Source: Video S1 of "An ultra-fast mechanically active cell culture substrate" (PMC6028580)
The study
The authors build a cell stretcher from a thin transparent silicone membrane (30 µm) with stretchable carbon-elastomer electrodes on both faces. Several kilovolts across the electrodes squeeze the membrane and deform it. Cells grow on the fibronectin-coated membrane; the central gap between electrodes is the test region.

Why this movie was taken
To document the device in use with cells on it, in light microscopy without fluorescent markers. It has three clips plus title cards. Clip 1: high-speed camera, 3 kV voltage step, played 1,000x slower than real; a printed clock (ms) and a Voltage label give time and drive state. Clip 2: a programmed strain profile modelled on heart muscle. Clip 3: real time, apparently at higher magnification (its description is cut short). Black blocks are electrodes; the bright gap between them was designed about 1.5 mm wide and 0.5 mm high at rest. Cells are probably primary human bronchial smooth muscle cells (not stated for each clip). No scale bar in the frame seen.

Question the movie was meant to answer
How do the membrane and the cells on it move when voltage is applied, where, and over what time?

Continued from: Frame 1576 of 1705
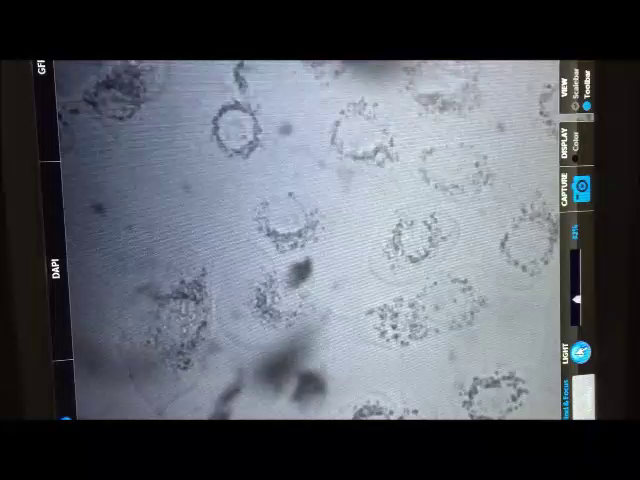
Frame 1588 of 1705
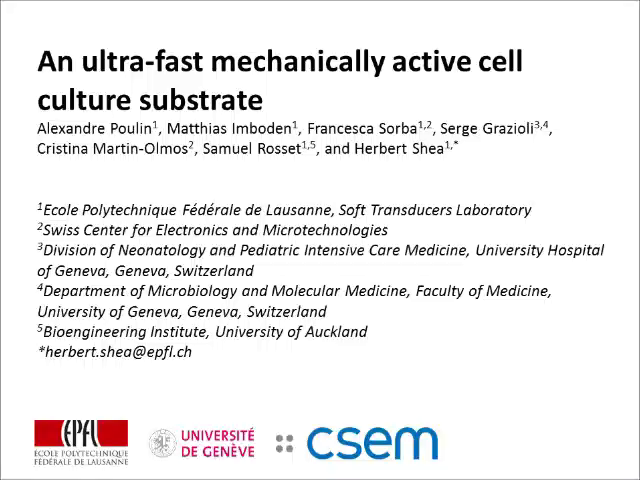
The A549 cells settle the last 1% or so of their recoil and then lie still until their clip ends and the credits replace them. They keep their spacing and shape; the remaining slow shift is shared with the software display, so it is camera drift rather than slip. The fine parallel lines fade while the cells stay unchanged, supporting the view that they come from filming the monitor rather than from stress fibres.

Taken together, the clips show a membrane that carries attached cells through mainly uniaxial stretch. The 3 kV step reached about 4% strain, nine-tenths of it within about 0.2 ms, with a small sideways ringing of the whole sheet; the programmed and periodic cycles reached about 9–10% with repeated return. Elastic recoil of the silicone and firm adhesions probably explain that return. Unloading was never timed in milliseconds, and the match to the heart-muscle curve can be judged only in outline. In the A549 cells the region around the nucleus strained about half as much as the sheet. Signalling and cytoskeletal remodelling remain untested, because nothing here reports them and the cells were followed only briefly.

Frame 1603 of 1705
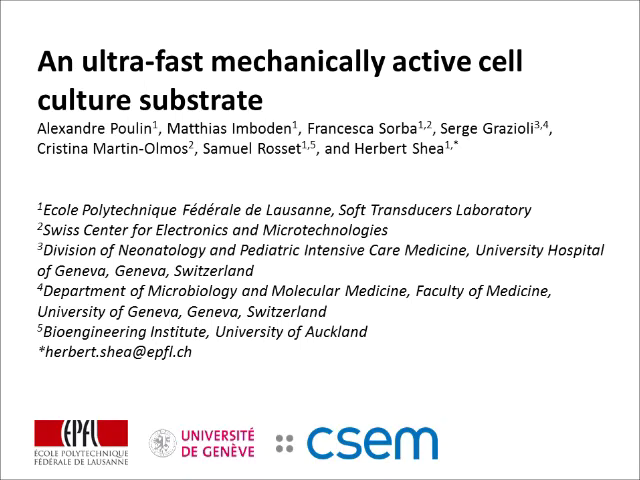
The A549 cells and the membrane stay out of view behind unchanging credits, so this interval adds nothing about strain, recovery or attachment.

The title calls the substrate "ultra-fast" and "mechanically active", which fits the clips in that the membrane supplied the motion and the cells appeared to be passive passengers. Speed and amplitude were nevertheless shown separately: the sub-millisecond step stretched the spindle-shaped cells by only about 4%, whereas the 9–10% cycles carried no clock and, for the A549 cells, ran at an everyday pace. No clip shows both together, and A549 cells were never seen under the fast step.

That matters because cytoplasm and adhesions are generally viscoelastic, and adhesion bonds respond to loading rate as well as to strain. Firm attachment in one test therefore does not guarantee it at another speed, amplitude or cell type.

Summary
Opposite charges squeeze the silicone under the electrodes; the electrode areas spread and stretch the passive gap membrane, which carries its attached cells. In clip 1, spindle-shaped cells, probably bronchial smooth muscle, lay still until voltage came on at 0.5 ms, when the first 0.25% or so of strain appeared. By 0.6 ms strain along the gap was nearly 3%, by 0.7 ms 3.6%, and it crept from 3.8% to just over 4% between 1.0 and 2.0 ms. The whole sheet also swung sideways by about 1% of the gap length at 0.8–0.9 ms and rang with a period of roughly 0.6 ms, fading. In clip 2 (frames 991–1111; no clock) a spindle layer went through four near-identical cycles: a pulse of about 9–9.5%, a dip about 1% below the plateau, a small bump and a plateau. In clip 3 (frames 1234–1588) A549 cells made four releases and three stretches of about 9–10%. Neighbours stayed together, without visible slip or detachment. Integrins on fibronectin probably transmit the strain, and the silicone's elastic recoil returns the cells. The timed step was too fast for calcium or myosin responses, so the cells were passengers there and probably in the cycles too.

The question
The movie answers it largely. For switch-on the answer is clear: frames 403–601 show membrane and cells making about nine-tenths of the stretch within 0.2 ms, and frames 601–853 show them holding it while the sheet's sideways swing dies down. Motion runs along the gap's long axis, with gap height nearly unchanged. Cells near a nearly still region, right of mid-gap, move little, and those toward the ends move farther; travel therefore differs between cells even where strain is similar. Frames 1111 and 1405–1576 show reversible cycles. Unloading was never timed in milliseconds, and clip 2 resembles an inverted heart-muscle curve only in outline, since no reference trace is shown. The title card quotes a maximum strain rate of 570 per second; the 0.1 ms between views here gives an average of about 260 per second, so the fastest moment was probably shorter than one interval.

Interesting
First, A549 granule fields around the clear centre, probably the nucleus, changed length by only about 3–6% while the dark bodies on the membrane moved apart by about 9%. The region above and around the nucleus thus seems to take roughly half the strain, much as nuclei do in stretched MDCK cells (PMC12308074). Only four cells were measured, and granules mark the cytoplasm above the adhesions; a nuclear dye with membrane beads would test it. Whether the granules are lipid droplets, lysosomes or lamellar bodies is open; BODIPY and LysoTracker would help.

Second, the electrode outlines in clips 1 and 2 match notch for notch, so the two clips probably show one device. The gap cells look more uniformly aligned across the stretch in clip 2. Strain avoidance or growing density could explain this; I am unsure, since contrast differs and the order and interval are unknown. Time-lapse with an unstretched control and actin labelling would test it.

Third, if the gap is about 1.5 mm long, cells near the left end moved at roughly 0.2 m/s averaged over the step, and the whole sheet then rang sideways by some 15 µm. Fluid lagging above them could add a brief shear of order 10 Pa, which the sideways swing would bring even to mid-gap cells that the stretch barely moves. This is a rough estimate; tracer beads and calcium imaging along the gap could separate shear from strain.

